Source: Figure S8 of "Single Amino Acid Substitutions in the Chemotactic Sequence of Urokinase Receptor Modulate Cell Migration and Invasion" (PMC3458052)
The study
The authors change one amino acid, Ser90, in the urokinase receptor (uPAR), a surface protein that binds urokinase and vitronectin, and test what the changes do to cell behaviour, using cultured human cells and mice.

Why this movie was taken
It is one of five scratch-wound movies comparing parental, mock-transfected and uPAR-transfected cells. Here HT1080 human fibrosarcoma cells, which have their own normal uPAR, also stably express uPAR with Ser90 replaced by proline (S90P); they are a pool of transfectants. A confluent layer was scratched with a pipette tip and kept in medium with 10% serum at 37°C, 5% CO2. Single panel, transmitted light (inverted phase-contrast microscope), no fluorescent marker. One field was scanned every 30 min for 20 h; the file has 39 frames, so whether it covers the full period is unsure, and no clock is printed. The white box and line labelled 675,68 µm are a drawn overlay: the box outlines the scratch in the first frame and the line spans its width.

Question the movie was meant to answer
How does the scratched area change over time in cells that carry S90P uPAR alongside their own?

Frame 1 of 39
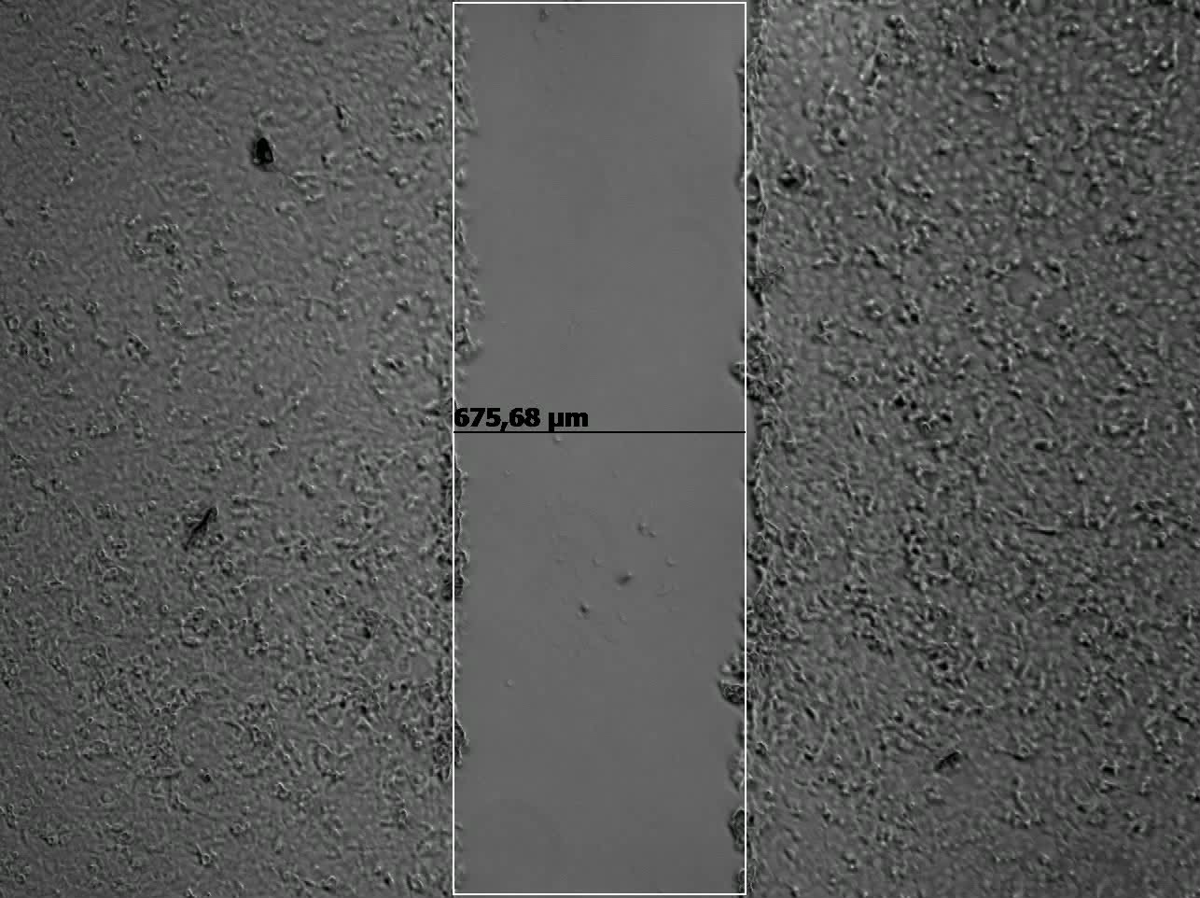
HT1080 fibrosarcoma cells form the two packed sheets flanking a freshly scraped strip, and the system being tested is how they reoccupy it. Such mesenchymal-type tumour cells normally fill a gap by crawling: actin pushes a lamellipodium forward, integrins grip vitronectin and fibronectin adsorbed from serum, and myosin pulls the rear along. uPAR has a GPI anchor and no cytoplasmic tail, so it steers this machinery through partners. It binds urokinase and vitronectin, and in other work its Ser88–Tyr92 stretch engages formyl peptide receptors and influences integrins. Proline at position 90 sits within that stretch and could alter its shape. Because these cells keep their own uPAR, the movie asks whether the mutant can override, assist or leave unchanged the normal receptor's function.

At this moment the wound is essentially unhealed. The marked gap, about 676 µm, is bare apart from a few specks, probably debris or loose cells, and the cells stop abruptly at both margins. Dark clumps along the edges are probably cells torn and folded back by the tip. No front of spread cells has yet advanced into the gap. Over 20 h, division could also contribute to closure, since 10% serum supports growth.

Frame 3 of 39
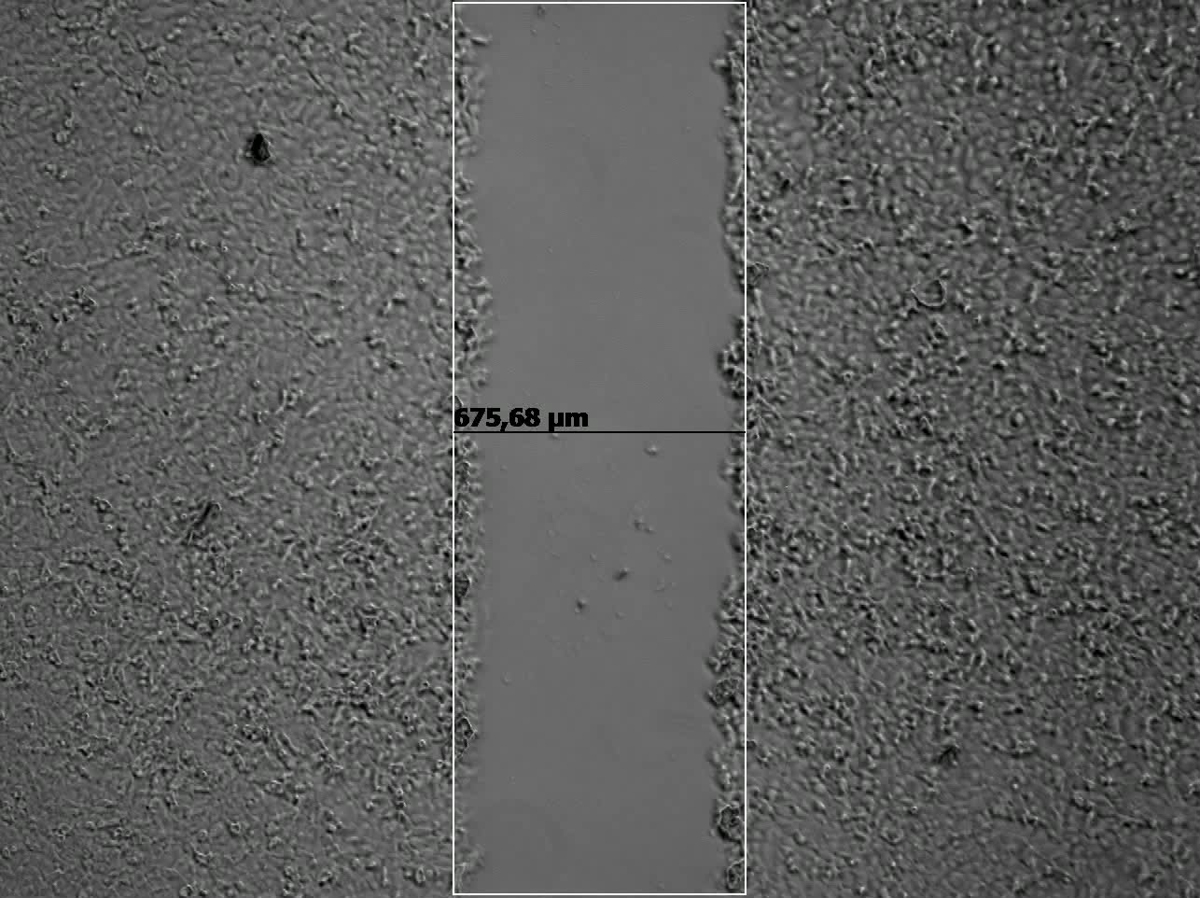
The S90P-expressing cells have begun to migrate into the wound from both sides. Within about an hour, the sharply cut margins become ragged fringes, and cells now occupy ground inside both long sides of the original outline. Each front has moved roughly 35 µm: about 14 µm in the first half hour and 20 µm in the second, averaged over both margins so that the field's sideways drift of about 10 µm cancels. Any delay while margin cells re-spread and polarise is therefore short; Rac-driven lamellipodia are probably already pushing into free substrate within the first half hour.

Crawling explains this better than division, which could add few cells in an hour. Relaxation of the torn margin may also contribute: some edge clumps have shifted slightly inward. The front remains close to the sheets, with almost no detached cells ahead of it. Mutant uPAR does not prevent wound entry. Parental and mock-transfected layers, one field each, gain about 30 µm per side in the same hour, so no clear S90P effect has appeared yet.

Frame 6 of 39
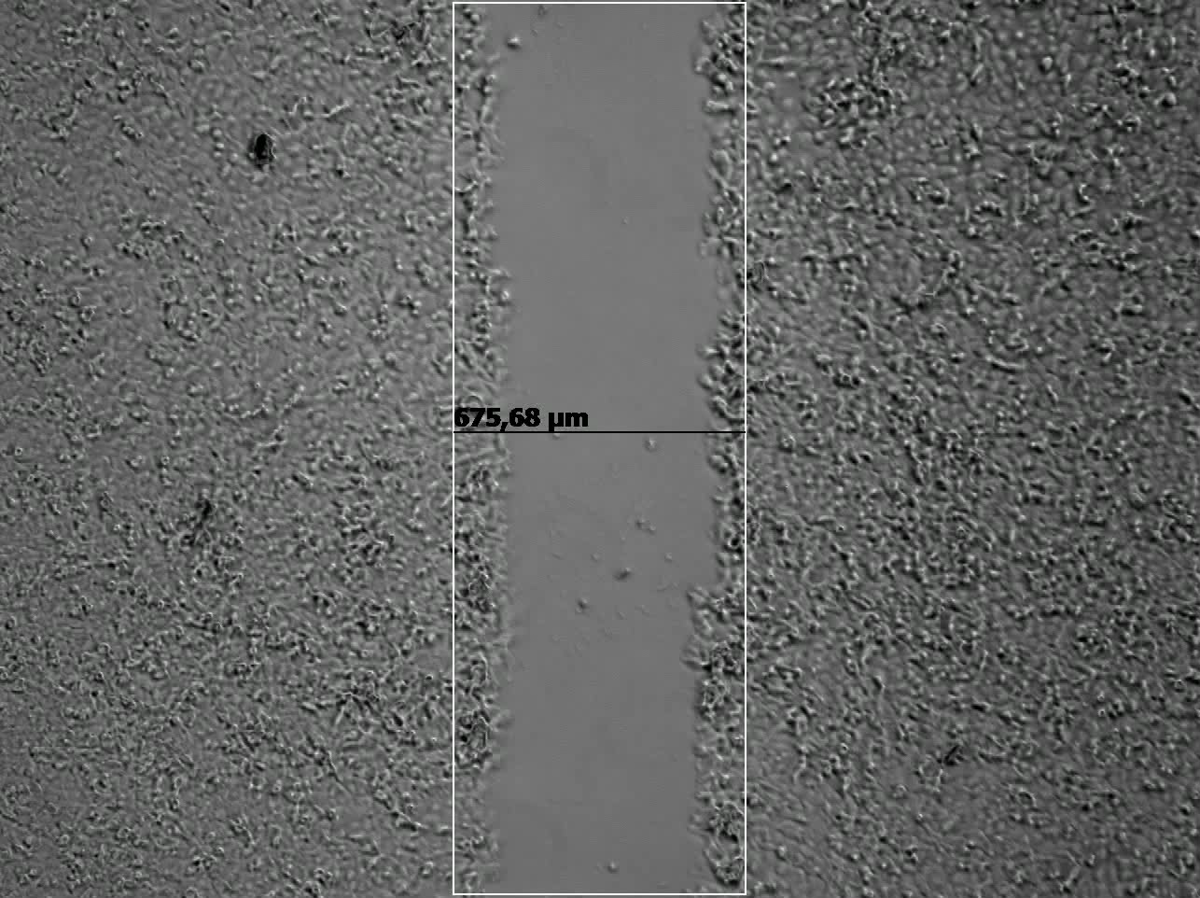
The S90P-expressing cells are now in sustained, two-sided migration: over about 1.5 h each front has advanced roughly 40–50 µm, leaving a bare strip of about 470 µm. The gain, around 30 µm per hour per side, suggests that the margin cells have polarised and are cycling through protrusion, integrin adhesion and rear retraction.

The sheet follows its leaders. Dark clumps at one margin have been carried inward by roughly 30 µm, less than the front itself, and the invaded band is filled with cells. Crowding behind and open substrate ahead probably maintain this direction. Repulsion between neighbours is a weaker explanation, since colliding HT1080 cells were seen elsewhere to keep moving forward after contact with each other [PMC6589087].

One cell near the upper end breaks away: it first juts from its front, then separates between 1.5 and 2 h as a compact, rounded body and moves ahead alone. Such release fits loose cell-cell contacts, though nearly all other cells stay with the fronts. The specks farther out in the gap neither spread nor crawl, so they are probably debris. Division remains a minor candidate at this timescale, and movement alone cannot separate mutant from endogenous uPAR activity.

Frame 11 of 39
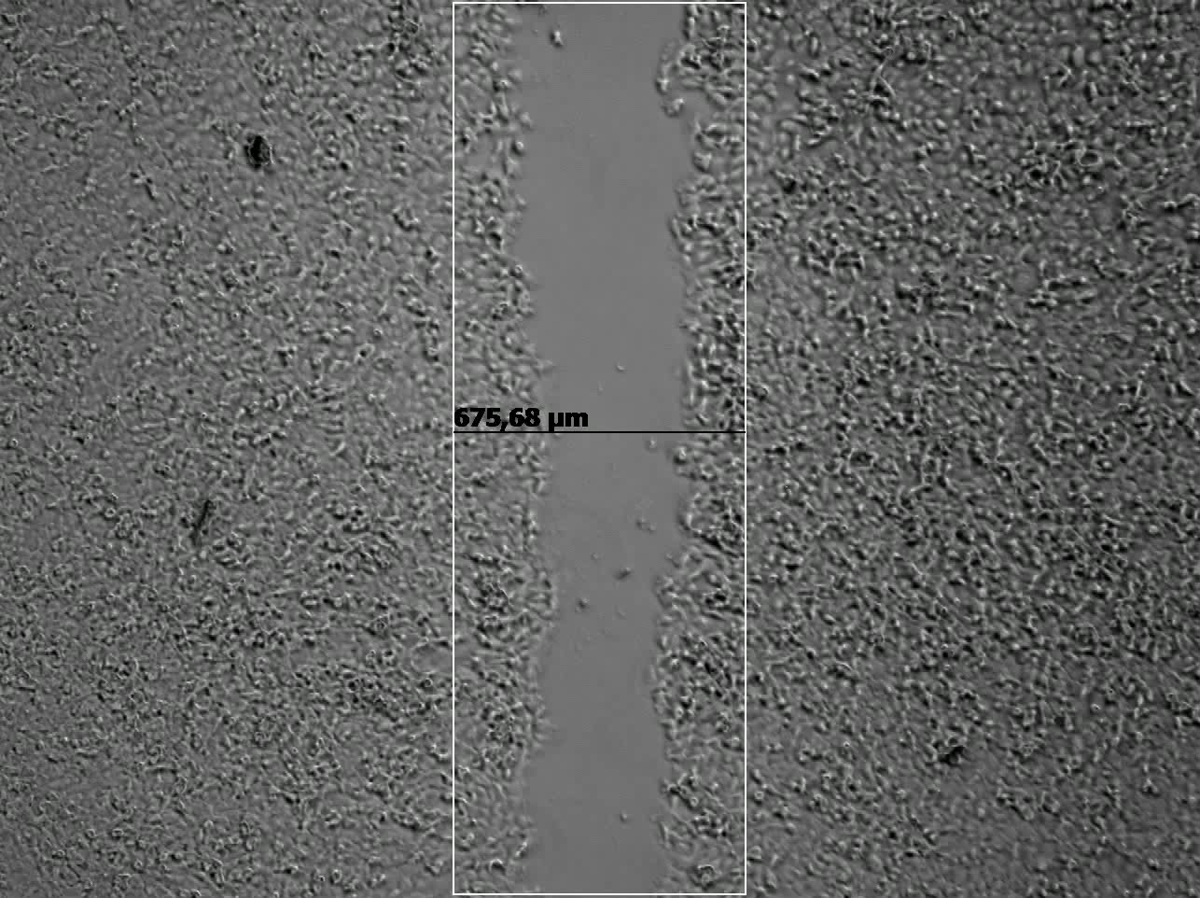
The S90P-expressing cells keep migrating from both margins with little slowing, and have now covered about half of the original wound. Each front gains roughly 75 µm in 2.5 h, about 30 µm per hour, leaving an average bare strip of about 320 µm. This near-constancy suggests that the adhesion–protrusion cycle remains well supplied and that the fronts are still too far apart to affect each other.

Recoil of the torn sheet is now a weak explanation, because it should have decayed with time. Dark clumps deep in both sheets barely move, so the monolayer is not sliding in bulk. Cells deep in the sheets nevertheless rearrange about as much as those near the margins, so these cells are motile everywhere and what the free edge adds is net direction.

The fronts advance unevenly: about 34 µm per hour per side below the middle against about 24 above it, so the strip narrows there first. A small chain of cells juts out near one end while staying attached. The single released cell travels about 100 µm farther into the gap, faster than the front behind it for the first two hours, then stalls. This fits individually motile cells with loose cohesion, although passive carriage of a rounded cell cannot be excluded. The other specks stay fixed, supporting debris. Division may help keep the invaded band filled, but cannot be resolved here.

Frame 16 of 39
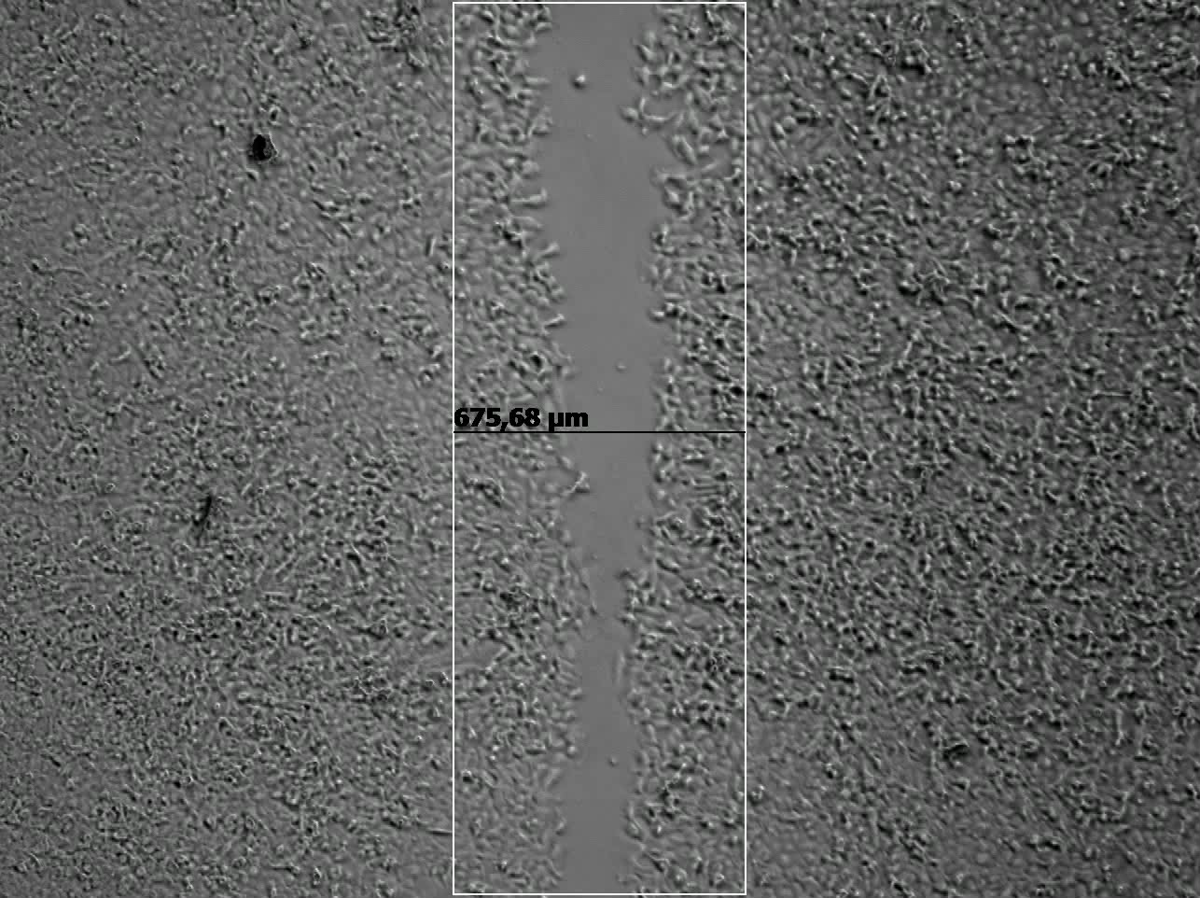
The S90P-expressing cells continue to migrate from both margins at close to the earlier pace: over 2.5 h each front gains roughly 70 µm, a little under 30 µm per hour. The mean bare strip falls to about 175 µm, a little over a quarter of its starting width. Any slowing is too small to separate from the uneven edge, so the cells probably still find enough free substrate and matrix ligand.

The fronts nearly meet below the middle, about 70 µm apart, but have not clearly joined; the widest parts above are about 250 µm or more. Near the upper end, front cells are elongated with bare spaces between them, which suggests they spread and separate as crowding eases. This favours migration over division as the main driver, though divisions cannot be resolved.

The released, still rounded cell moves again after its stall, by about 110 µm, now mostly along the gap and with changing orientation. Its change of course suggests a loosely attached live cell choosing its own direction without neighbours to guide it, while fixed specks simply stay put as the front reaches them.

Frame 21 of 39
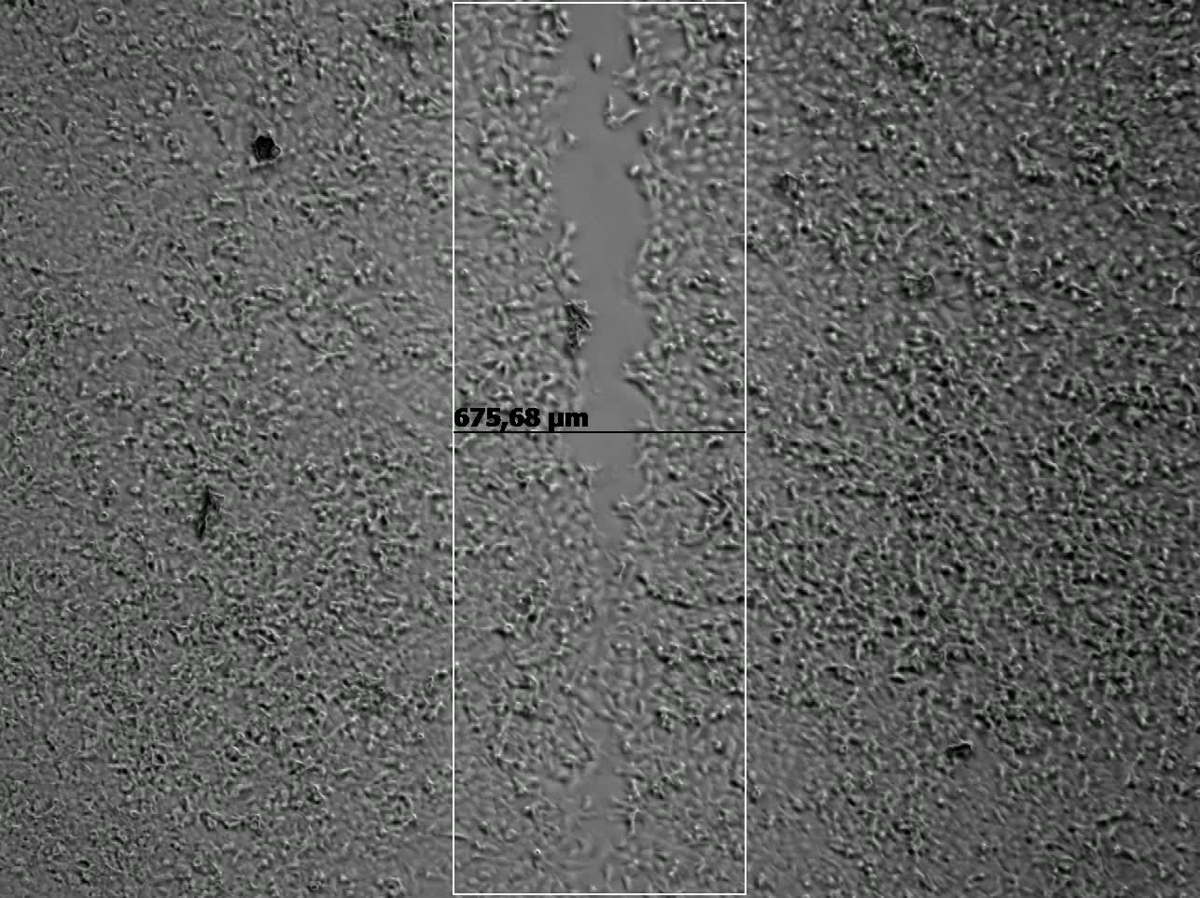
The S90P-expressing cells have begun to join their two fronts, about 10 h in. Below the middle, where the gap was narrowest, cells from both sides now meet or nearly touch, leaving only slivers of bare substrate. Above, an open pocket remains, up to about 190 µm wide, and the mean bare strip is roughly 85 µm.

Each front gained about 45 µm in 2.5 h, under 20 µm per hour, so closure has slowed. Below the middle this largely reflects running out of free space as the fronts meet. The upper fronts, not yet touching, slowed only modestly, from about 24 to 19 µm per hour per side. Thinning cell supply behind them is possible; edge irregularity limits the estimate. Contact inhibition is a less certain cause, since HT1080 cells elsewhere kept moving forward after meeting each other [PMC6589087].

Near the upper end, elongated cells reach out ahead of their front, and the released cell keeps moving and is now slightly elongated, further evidence that it is alive. A dark clump that abruptly appeared in the gap at about 8 h is probably settled debris; the nearby front has since grown around it without obvious arrest.

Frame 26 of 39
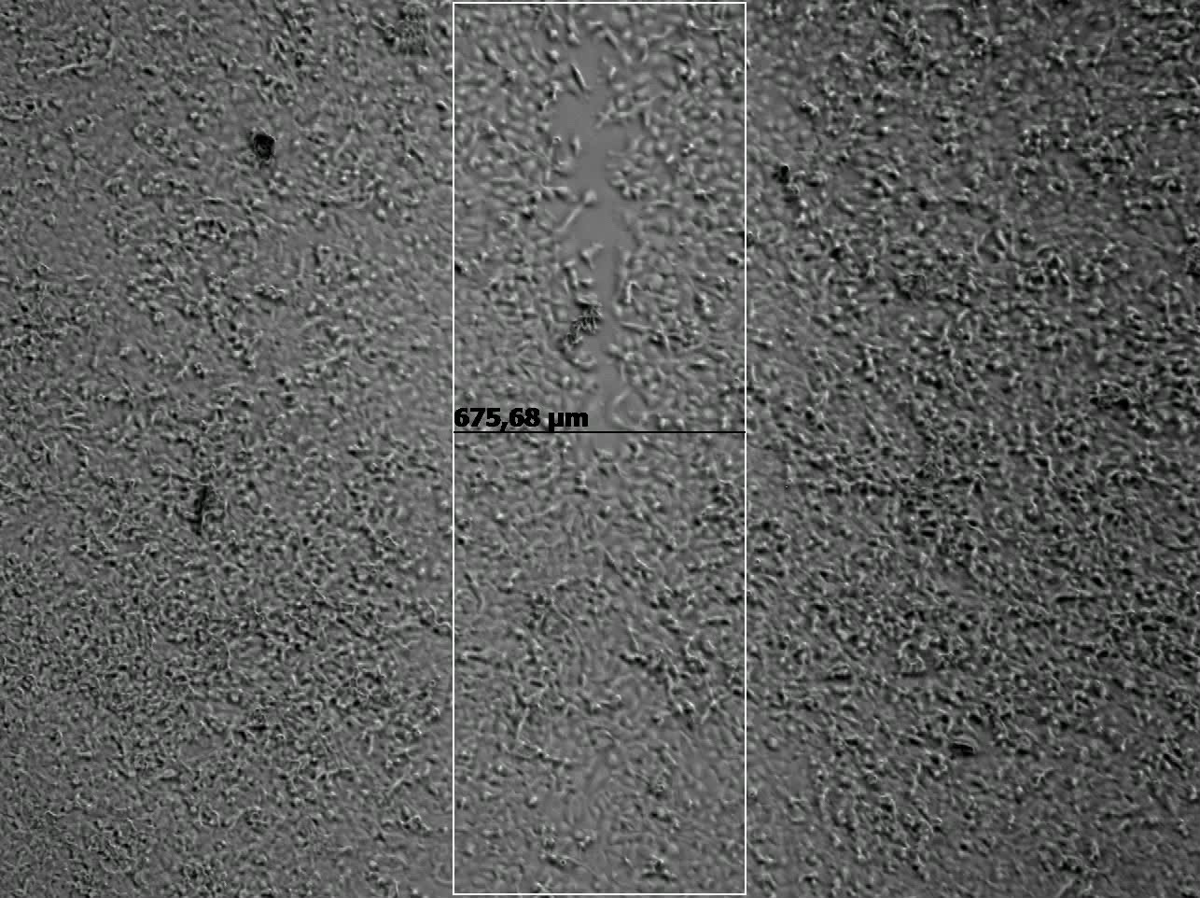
The S90P-expressing cells are now knitting their two fronts into one layer, about 12.5 h in. The slivers left below the middle have filled, and the merged region has extended upward to about the midline. Cells there look broader and less crowded than those in the old sheets, so migrating cells have probably spread to share the new space; division may contribute but cannot be resolved.

In the upper part, only a narrow, irregular strip stays bare, mostly under about 100 µm wide. These fronts still advance at roughly 15 µm per hour per side, similar to the last interval. Slowing therefore isn't confined to touching fronts, which weakens contact inhibition as the sole cause and leaves reduced crowding behind them plausible.

One elongated cell swings from lying along its front to pointing across the gap, fitting protrusion toward free substrate. The settled clump shifts inward slightly and changes outline, probably because cells pull on it.

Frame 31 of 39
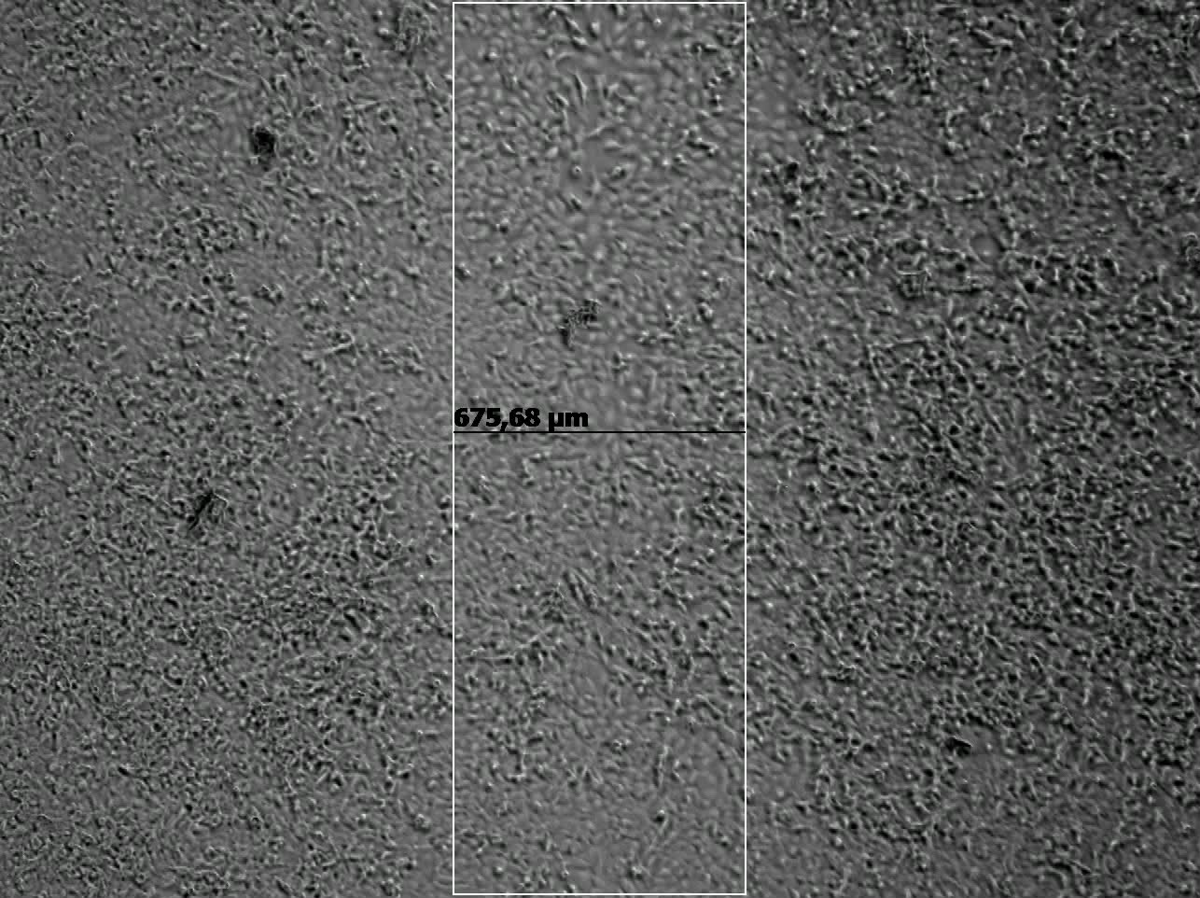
The S90P-expressing cells have completed closure, about 15 h in: the two fronts now form one continuous layer, with only cell-sized bare spots along the upper seam. Cells bridge the remaining strip by about 13 h and split it into separate pockets. The narrow slit near the midline mostly fills first. The wider upper pocket then shrinks over about two hours, with elongated cells pointing into it from several sides before it disappears.

Pockets mostly 60–100 µm wide closing this quickly imply roughly 20–25 µm per hour per side, so the cells did not slow further near contact. Entry from their ends as well as their sides probably helped. This weakens falling cell supply as a limit, and argues against contact inhibition as a brake. A shared contractile purse-string, known from epithelia, is not evident; individual crawling and spreading fit better.

The healed band has lower relief than the flanking sheets, so its cells are probably flatter, less crowded or both, as expected if they migrated and spread to fill it. Cells in the flanking sheets keep rearranging without net advance, while dark clumps there stay put. Mutant uPAR is compatible with full closure. At this time parental and mock-transfected layers still have about a tenth of their strips bare, but with one field each this is only suggestive of faster closure with S90P.

